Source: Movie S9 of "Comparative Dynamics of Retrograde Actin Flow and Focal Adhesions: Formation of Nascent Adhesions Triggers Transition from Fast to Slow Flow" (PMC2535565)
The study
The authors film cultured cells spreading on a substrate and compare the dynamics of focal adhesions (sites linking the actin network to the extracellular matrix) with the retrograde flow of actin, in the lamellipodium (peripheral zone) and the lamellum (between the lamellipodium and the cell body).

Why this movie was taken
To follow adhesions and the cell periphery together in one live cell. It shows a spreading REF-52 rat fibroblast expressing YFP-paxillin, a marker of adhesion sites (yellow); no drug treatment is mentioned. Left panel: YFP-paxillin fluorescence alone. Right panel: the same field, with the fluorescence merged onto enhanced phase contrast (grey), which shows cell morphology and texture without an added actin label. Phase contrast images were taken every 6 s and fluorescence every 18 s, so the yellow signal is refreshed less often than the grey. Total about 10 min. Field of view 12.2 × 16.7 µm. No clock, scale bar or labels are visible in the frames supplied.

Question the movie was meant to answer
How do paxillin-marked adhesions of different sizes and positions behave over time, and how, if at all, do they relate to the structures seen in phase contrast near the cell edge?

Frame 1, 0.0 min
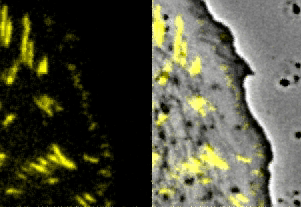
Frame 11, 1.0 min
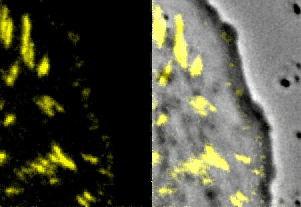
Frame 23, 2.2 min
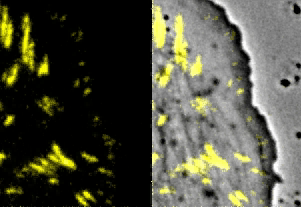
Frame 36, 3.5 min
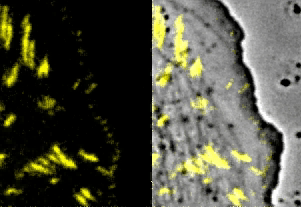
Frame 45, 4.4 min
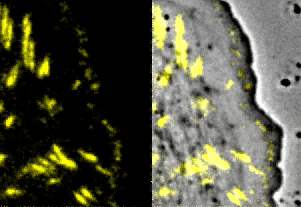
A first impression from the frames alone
The two small adhesions that survive were both founded in the wake of the travelling spike. Seen: the pointed protrusion runs down the margin from 0.0 to about 2.5 min. It passes the level of the outer remnant before or near the start, and the level of the inner adhesion at about 0.3-0.5 min. Paxillin spots are present at both places by about 0.5-0.8 min, and both places still carry spots at 10.0 min. Most rim spots founded later, for example in the 3.3-5 min chains, fade although they had five minutes or more in which to mature. Inference: a passing actin-rich spike may leave adhesions with more integrin, or a stiffer actin template, and so raise their odds of survival. That would make adhesion fate depend on the edge event that founded the adhesion as well as on later tension. The sample is very small, so coincidence is a real alternative.

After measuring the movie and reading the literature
Surviving adhesions were not left by passing spike
A pointed bump runs along the edge of one cell and two small anchoring spots on its path last to the end, but the stronger one was already in place before the bump arrived, so the bump cannot have founded both.

The tests this claim most needs came out against it or cannot be run. At least two of the four main survivors were present before the spike arrived, and no movie opened offers unswept spots of equal age, actin and force to show a cause.

Cells put down many tiny adhesions at the advancing margin, and few persist. The first reader proposed that a pointed protrusion running along this margin founded the two small adhesions that lasted. The movement is real: the tip runs from y=75 px in frame 1 to y=185 by frames 27-28, though it is blunt or out of focus in frames 9-12.

The order of events fails for the stronger survivor. In frame 1, with the tip at y=75, paxillin already covers y75-87 at the inner adhesion's position. The spike crossed y80-84 only at about frames 3-5. In nine of nine tracking settings the inner track starts at frame 1 and continues unbroken through passage. The streak may hold more than one spot, so some identity doubt remains, but the site was occupied first.

The outer remnant does become clear in the wake, at frame 7. It nearly vanishes at frames 31-34 and then returns, so it may have been founded twice.

There are other survivors. One at (103,171) preceded passage by at least 104 s, and one at (103,122) was born about 86 s after it. Of ten tracked spots present at passage, eight failed. Wake birth within 60 s showed no link to survival in any of nine settings, but it involved only one to three spots.

Two measurements lean the other way. Early-born spots survived somewhat more often than late ones, for example 4 of 20 against 0 of 11, although late spots had less time. And in six settings two survivors were born before passage, which a reinforcing effect would allow.

The inner adhesion brightened mainly after 6 min, with the edge more than 2.5 µm away. This suggests, but does not show, that its fate was settled by later events.

Movies S5-S8 give no clear second example by eye. The paper's legend describes this movie as a row of small adhesions in continuous turnover. The nearest paper opened ties adhesion fate to lamellipodial cycles and found that moving filopodia tips did not change adhesion growth; another saw no obvious paxillin on laterally moving filopodia.

The movement and the fading are seen in one cell; founding by the spike is not supported, and a small reinforcing effect is untested.

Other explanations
A. The spike founded the survivors (the reader's reading), about 3%. For: outer remnant appears behind it. Against: the inner adhesion and (103,171) precede passage; the outer remnant nearly vanished at about 3 min.
B. The spike or a following ruffle reinforced spots already present, about 8%. For: two long survivors, (77,80) and (103,171), were present when it passed; spots born before passage survived in 2 of 7 to 2 of 14 cases in six settings. Against: 0 of 7 to 0 of 13 in the three tight-linking settings; 8 of 10 spots present at passage failed; strengthening came minutes later. No unswept comparison.
C. The frame-1 inner streak was replaced by a new spot at y84 after passage; an identity doubt of about 10%, overlapping the others. For: the peak moves from y80 to y84 between frames 4 and 10, and one streak may hold several spots. Against: y84-85 was already lit in frames 1 and 4, and the response at y81-87 never falls below about 38.
D. Adhesions cause the edge irregularity, as the paper says of ruffling at new adhesions, about 4% here: this spike moves past several spots and is not pinned to one.

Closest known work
Nearest: PMC4167701 (passages opened): in REF cells, filopodia shaft adhesions mature only if the neighbouring lamellipodium cycles through advance and retraction. Same: cell type, adhesion fate tied to edge events. Differs: anchored filopodia, not a laterally travelling spike; movement of non-adherent tips, lateral movement included, did not alter growth of proximal adhesions, which goes against the claim. Left as new here: only an untested effect of a travelling spike.
PMC2910478 (passages opened): laterally moving filopodia; no obvious paxillin, talin or vinculin on them, unlike stationary ones. Differs: no survival tracking.
PMC8009661 (passages opened): non-maturing adhesions last about 6-7 min, maturing ones over 15 min with steadily rising force. Same: only a subset survives. Differs: no edge-spike variable.
PMC3206032 (abstract opening only): integrins engage behind ventral actin waves; a similar wake idea, not the cell margin.
PMC2535565 (source, opened): reports the turnover, not the spike.

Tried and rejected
Wake birth against survival: first tested in three windows (0-30 s empty; 0-60 s 1 of 3 against 3 of 26, p=0.37; -18 to +36 s 1 of 1 against 3 of 28, p=0.14, a window that admits the inner spot only by allowing birth before passage), then over nine threshold and linking settings (p=0.19-1.0). Survival of spots present at passage: 2 of 10. Drift and bleaching rejected as causes. Weak points: automatic tip finding failed in frames 9-12 and jumped to other objects in frames 4, 11 and 13, so those positions were set by eye; passage above y75 is extrapolated; births are uncertain by one 18 s refresh; track counts change with settings, and tight linking splits even the obvious inner adhesion; the threshold mismatch in a check is unexplained.

